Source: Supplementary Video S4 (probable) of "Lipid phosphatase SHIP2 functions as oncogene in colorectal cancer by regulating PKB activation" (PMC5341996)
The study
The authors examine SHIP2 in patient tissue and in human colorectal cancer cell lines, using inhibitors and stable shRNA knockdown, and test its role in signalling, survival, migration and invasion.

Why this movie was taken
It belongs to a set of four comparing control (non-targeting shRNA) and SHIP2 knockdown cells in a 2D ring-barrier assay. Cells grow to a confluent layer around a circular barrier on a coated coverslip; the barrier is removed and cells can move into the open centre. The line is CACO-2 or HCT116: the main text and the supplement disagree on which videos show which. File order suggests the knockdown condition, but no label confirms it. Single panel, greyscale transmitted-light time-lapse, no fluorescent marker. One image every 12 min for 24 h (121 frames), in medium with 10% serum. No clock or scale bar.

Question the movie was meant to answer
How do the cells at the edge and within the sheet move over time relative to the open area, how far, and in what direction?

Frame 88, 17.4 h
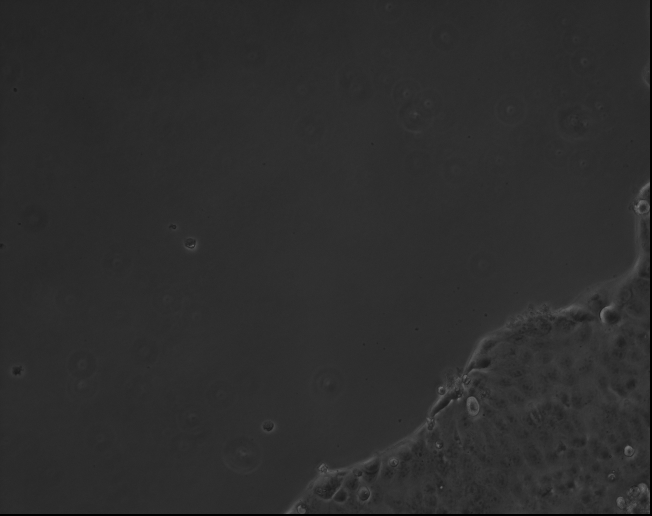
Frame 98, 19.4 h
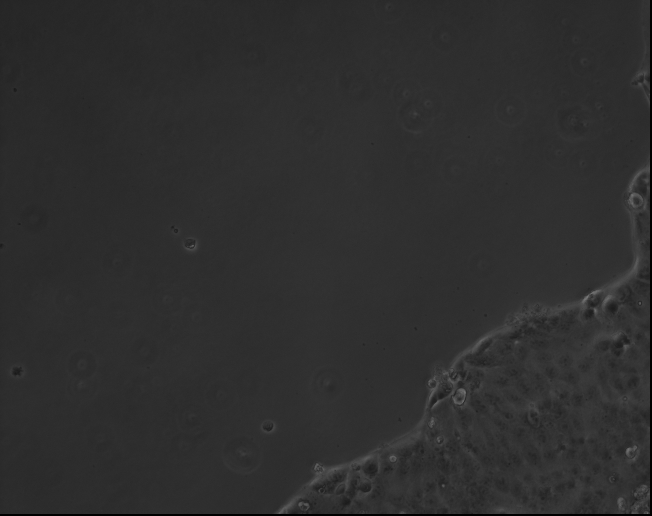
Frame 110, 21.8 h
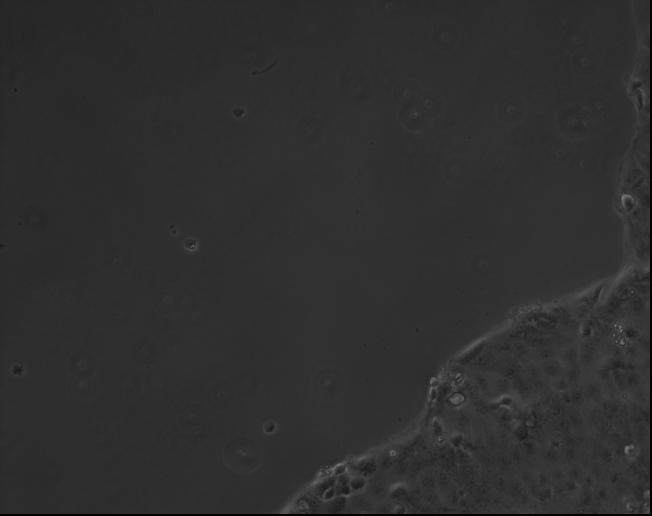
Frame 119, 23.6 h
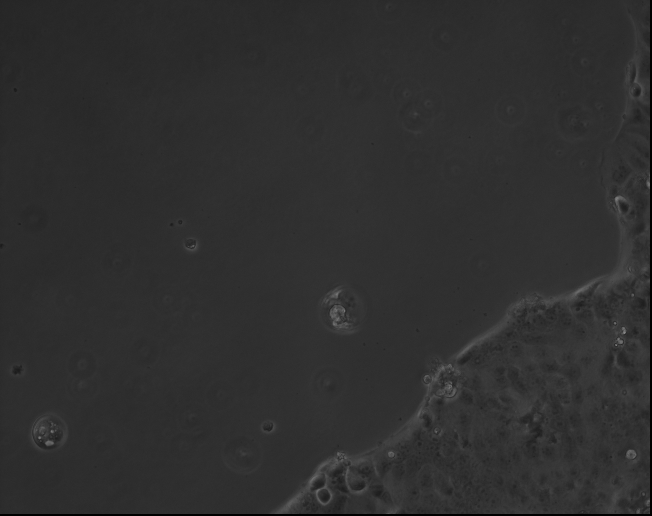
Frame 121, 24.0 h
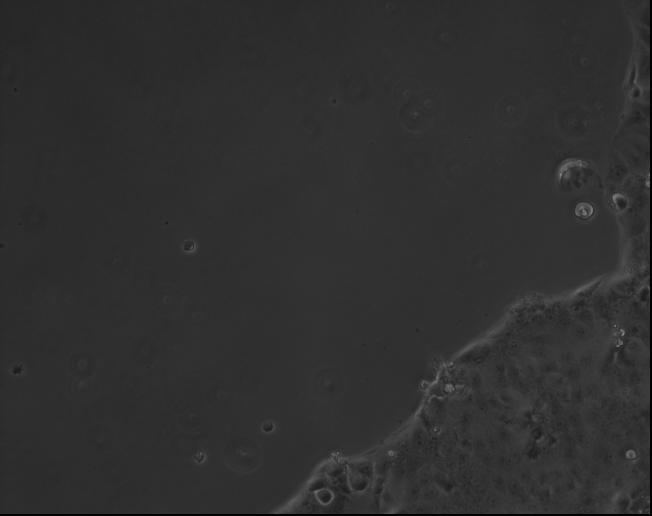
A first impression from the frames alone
The ledge gives way as the layer behind it buckles. Seen: around 20.4 h the narrow ledge cell is drawn into a long taper along the margin. It then shortens to compact bodies, and the riding cell and adjacent debris slide back together. From 21.2-21.8 h raised, dark cells appear behind the ledge, and at 22.6 h a thin ridge runs from the ledge toward them. The raised focus is still there at 24.0 h, where only a faint irregular patch was visible from about 17-20 h. Inference: when the edge loses grip, tension carried through the junctions collapses into the layer, so the recoil is not confined to the front row. The reverse is also possible: a contracting interior focus may have pulled the ledge off. The order of the two is what makes this worth checking.

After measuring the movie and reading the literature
Edge ledge and inner bulges coincide; link untested
Near the end of the movie one cell at the sheet's edge shortens and slips back while a few cells behind it bulge up, but this is a single event whose order cannot be settled at 12-minute sampling, and similar bulges occur earlier in the same sheet.

The order of edge and interior events, which the first reader wanted settled, cannot be settled here. It is one event, sampled every 12 min, with no force or cell-fate marker.

What is seen is real. A cohesive sheet, probably CACO-2, advances slowly; the stage drifts at most 0.2 px. One narrow edge cell is a long taper at frame 103 and a row of compact beads by 107-108. The upper ledge retreats about 8 px, mostly from 104 to 107, then recovers; the other 3 of 4 margin stations do not retreat. A ball riding the ledge slips 12 px, mainly downward. Behind it, cells bulge at three places: A, nearest the ledge, converging from 102; B, which looks like a division; and C, the first reader's focus, which begins at 104-105 and peaks at 105-106. A ridge joins ledge and C at 112-114.

The flow evidence is mixed. In the first strong step, motion toward C is 2.4 px near C and 0.6-0.7 px near the ledge. That favours an interior start, but the inner bin lies close to C and may be its own deformation. In 107-109 the gradient reverses, and the net displacement over 105-111 is 3.5-4.5 px near the ledge and 0.8 px near C. The ledge step comes one frame before C's peak; A starts one to two frames before the ledge. So neither direction is shown, and edge-led recoil is not excluded.

A shared cause is not required. Domes, ridges and clusters occur at frames 27-33, 37-50 and 57-75, and 7 of 7 strong earlier in-sheet hits inspected were changing cells. In an always-inside box, 15 of 19 foci precede frame 76, and 71% of earlier 7-frame windows contain one. Against this, the box holds none from 76 to 105, so the late burst follows a quiet spell and the coincidence is less ordinary than that rate suggests. Upwelling is also seen in s004, though only 1 of 4 inspected hits there was clearly within the sheet.

I favour ordinary local rounding, division or loss of spreading coinciding with one edge-cell shortening (about 55%). The causes are untested.

The paper reports tracks and distances, not this. The nearest known result is sheet retraction after edge cells are removed (PMC3167843); followers pulling on edge cells (PMC6110746), neighbours closing on an extruding cell (PMC7810754) and mitotic escape and return (PMC4696517) are established.

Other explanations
(1) Interior-led pull on the ledge, about 20%. For: A converges 1-2 frames before the ledge step, 105->106 flow is strongest next to C, and a ridge links C and ledge. Against: the ledge step (104->105) comes before C peaks; the 50-64 px bin lies 7-21 px from C and so partly measures C's own deformation; baseline drift and noise are larger near the ledge (sd 1.02 against 0.32), so z-scores exaggerate the gradient (change from baseline is 1.5, 1.0, 1.6, 2.6 px); a bead 19 px from A moves only 1-2 px; the ball moves down, not toward C; the ridge appears about 1 h after the shortening. (2) Edge-led recoil into the layer (the first reader's main reading), about 15%. For: the ledge step precedes C's peak by one frame, net backward motion over 105-111 is larger near the ledge (3.5-4.5 px) than near C (0.8), and flow at 107-109 is larger near the ledge. Against: A starts earlier, flow in the first strong step is largest near C, near-ledge motion in that step is within 1.4-1.7 sd of earlier motion, and 3 of 4 margin stations do not retreat. (3) Settled debris at C, about 10% as a contributor: a bright fleck sits there, but domes arise in place and neighbouring texture is displaced. Stage drift is excluded.

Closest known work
Nearest: PMC3167843 (opened, passages): enzymatic removal of edge cells makes the sheet retract, with displacements over 100 um by PIV. Same: backward motion behind an edge. Different: imposed, sheet-wide, starting at the wound. PMC6110746 (opened, passages): followers pull on future leaders, and traction rises behind them first; same interior-to-edge direction as rival 1, but the outcome is protrusion and force was measured. PMC7810754 (opened, passages): neighbours crawl and contract inward around an extruding cell. PMC4696517 (opened, passages): mitotic cells round up, escape confinement and daughters return. Left as new: only the unproven possibility that one ledge shortening and nearby interior bulges are mechanically linked.

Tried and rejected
Whole-sheet convergence counts (214 here, 271 in s004) were not used as rates because top hits included floating debris. The always-inside box excludes foci A and B. The kymograph shows interior texture static at about 92-104 and disturbed at 45-85 px from about 105; its near-ledge part is dominated by the ball. Corridor values at 111-113 (up to 3.9 px) are unreliable because texture changes abruptly. My earlier claim that the flow gradient contradicts edge-led recoil was withdrawn: it rested on one frame step and the net displacement runs the other way.

